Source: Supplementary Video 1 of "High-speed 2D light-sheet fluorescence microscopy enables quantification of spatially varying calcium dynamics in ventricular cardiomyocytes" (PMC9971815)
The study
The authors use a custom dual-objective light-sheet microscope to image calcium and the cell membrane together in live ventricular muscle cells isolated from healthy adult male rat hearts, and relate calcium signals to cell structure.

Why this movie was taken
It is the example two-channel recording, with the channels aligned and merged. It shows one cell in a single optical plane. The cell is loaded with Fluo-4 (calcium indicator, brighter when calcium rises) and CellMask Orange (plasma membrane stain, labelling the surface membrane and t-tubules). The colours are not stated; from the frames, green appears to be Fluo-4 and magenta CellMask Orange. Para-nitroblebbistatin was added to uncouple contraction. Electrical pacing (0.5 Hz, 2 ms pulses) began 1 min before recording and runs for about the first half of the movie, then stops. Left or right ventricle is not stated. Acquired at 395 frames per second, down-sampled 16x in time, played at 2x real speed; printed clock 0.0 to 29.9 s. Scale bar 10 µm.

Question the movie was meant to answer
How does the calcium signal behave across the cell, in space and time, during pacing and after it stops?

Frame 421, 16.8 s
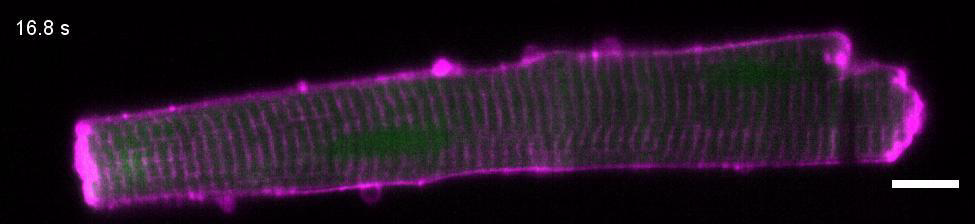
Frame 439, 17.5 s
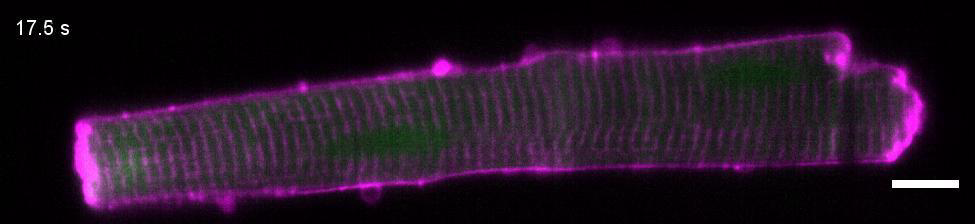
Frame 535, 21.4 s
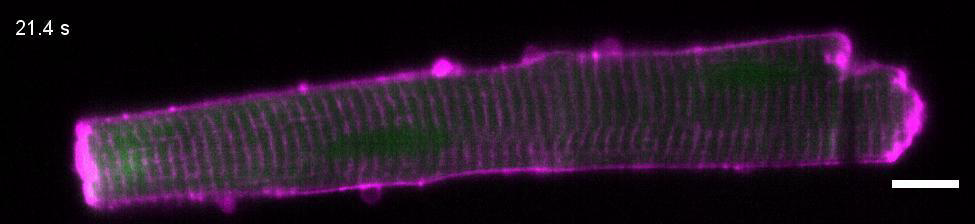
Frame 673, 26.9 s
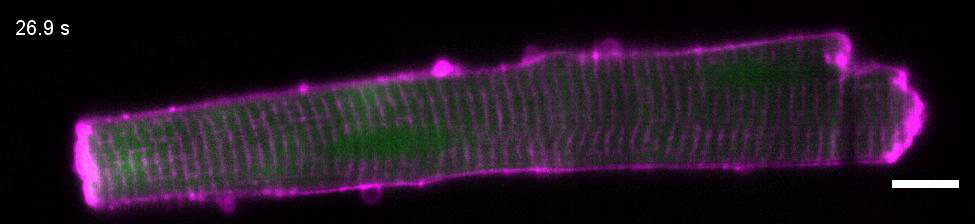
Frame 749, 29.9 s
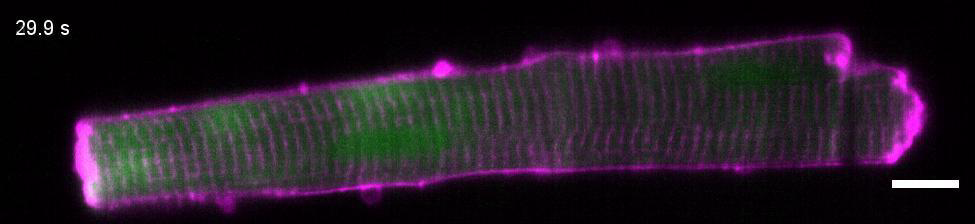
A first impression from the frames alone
At rest, local calcium release lasts for seconds at fixed sites without becoming a travelling wave, and only in one half. Seen: with no whole-cell beat after about 14.1 s, Fluo-4 rises under the surface beside the nearer nucleus at 23.4 s, off its inner tip at 23.7 s and toward the straight end by 24.4 s. It fades after about 25 s, then rises again from 26.1 s and stays raised to 29.9 s. The far half shows only brief spots. Known: sparks usually last tens of milliseconds, and waves normally cross a cell. Inference: an intermediate state between spark and wave, in which clusters reopen repeatedly or stay partly open while uptake or weak coupling blocks relay. One cell and one plane cannot show how common it is.

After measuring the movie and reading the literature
Resting heart cell holds seconds-long local calcium plateaus
In one rat heart muscle cell, about 8 s after the last paced beat, five spots (four in one half, one just past the middle) held raised calcium for about one to several seconds without it spreading through the cell.

What failed first. The plateaus are not confined to one half: 1 of 5 sites lies just past mid-cell. Counted event by event, long releases are not significantly denser in the near half (4 of 55 against 1 of 26 lasting a second or more, p=1.0), and their late appearance is borderline (p=0.05, or 0.17 at a stricter threshold). Tests that would decide the cause (raw 395 frames/s data, volumes, drugs, a dark control, more cells) cannot be run here.

What is there. Sparks in this paper average 28 ms. About 8 s after the last beat, five fixed spots brighten and stay bright for one to several seconds: under the surface beside the nearer nucleus, at that nucleus's edge, off its inner tip, toward the straight end, and just past mid-cell, peaking at 1.9-2.5 times rest. The first two may be one site. Of 10 plateaus, 7 rise within 0.24 s; three climb slowly. All 6 that end in view fall faster than the paced transient at the same spot, four clearly and two barely. No front travels in this plane, though one site widens from about 5 to 11 um.

The real asymmetry is regional. After 23 s mean Fluo-4 is 24-36% above rest in the five straight-end bands and 4-12% beyond. The membrane dye hardly changes, drift is under 2 pixels and tubule sharpness holds, so display, focus and dye movement are poor explanations; a small unexplained red excess remains.

Reading. Long-lasting sparks or small clusters in sustained firing, riding on a local calcium rise, fit best. Some plateaus flicker beyond matched noise and others do not, so a spark train and a steady leak both remain possible. End injury or loading may cause the rise, since that end is brightest and rises first, but light dose is a rival and the biggest rise is beside the nucleus. Mechanism, including failed relay, is untested.

The source paper shows this cell's rest period only as spark centres and one brief spark; its other opened figures and supplement pages show nothing on plateaus. Its analysis renormalises every 2.5 s and drops unfinished events.

The nearest paper opened, PMC4701461, calls seconds-long sparks widely observed, including near nuclei. PMC7921450 reports local non-propagating release after pacing in rat cells, controls included. This is one more example of a known behaviour, in one cell, not evidence of a new state.

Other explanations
1. Upstream injury or loading of the straight end (about 50% as cause of the regional rise). For: highest resting Fluo-4, first to rise at about 20.3 s. Against: the largest rise is not at the end but beside the nucleus (1.36/1.35 versus 1.27). The end band's high F0 lowers its ratio.
2. Photodamage or higher local light dose (about 25%, can coexist). For: both dyes brighter toward the straight end (rest Fluo-4 64-37 versus 28-32; membrane 88-55 versus 37-49 at x=640-820). Against: low power and a low-phototoxicity uncoupler; membrane brightness rises again at x=820. No dark control.
3. Perinuclear or nuclear-envelope release (about 25% for the 359-383 sites). For: adjacency; the nuclear ROI follows to 1.93; prior reports cited in PMC4701461. Against: 228 and 570 are away from a visible nucleus; the far nucleus is quiet.
4. Out-of-plane wave or release (about 10-15%). For: one plane; widening at 360; slow rise in 3 of 10. Against: fixed centres, seconds of holding.
5. Surface calcium leak as main source (about 10%). For: one sub-surface site, end rises first. Against: interior sites.
6. Focus, dye movement, lensing or display (<5%). Against: membrane channel, tubule contrast, kinetics. Small unexplained red excess noted.

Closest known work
Nearest opened: PMC4701461 (passages read): sparks of several hundred milliseconds to seconds are 'widely observed', including near the nucleus in ventricular myocytes without altered receptor opening; modelled as metastable firing of coupled release units. Same: local, seconds-long, ends at random. Differs: model plus cited drug experiments. It cites Yang and Steele 2005 (prolonged events at nuclei, adult cardiac myocytes) and Zima et al. 2008 (partial release inhibition); neither was read (PMC2242770 not open).

PMC7921450 (passages read): rat right-ventricular myocytes after pacing, controls included, have local non-propagating 'waves' attributed to clusters of sparks, separate from propagated ones. Same: rat, rest after pacing, local. Differs: 4 Hz pacing; no plateau duration in the passages read.

PMC10205181 (passages read): recurring spark sites over 15 s in rat myocytes; no seconds-long plateau in the passages read.
PMC5796647 (passages read): short-range 'ripples' and about 40 ms late sparks during paced transients.
PMC4874460 (passages read): oblique-plane light-sheet sparks and waves in rat; no plateau in the passages read.

Left as new: only the 2D view, in one intact cell with no release-channel drug, of several plateau sites on a regional rise about 8 s after pacing.

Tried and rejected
Strict one-half confinement: rejected by site 570 and by non-significant event counts. 'All plateaus switch abruptly': rejected, 7 of 10 rises and 3 of 6 falls within 3 frames. Membrane channel, drift and tubule contrast as explanations: rejected. One diffusing front from the straight end as the whole story: rejected, onsets are not ordered by distance (end about 20.3 s, 360 about 22 s, 570 about 22.6 s, 228 about 23.2 s, 383 about 23.4 s, 462 about 23.7 s). Purely perinuclear origin: rejected by 228 and 570. Spark train versus steady leak: undecided. A check failed (script error) and was rerun as a check.

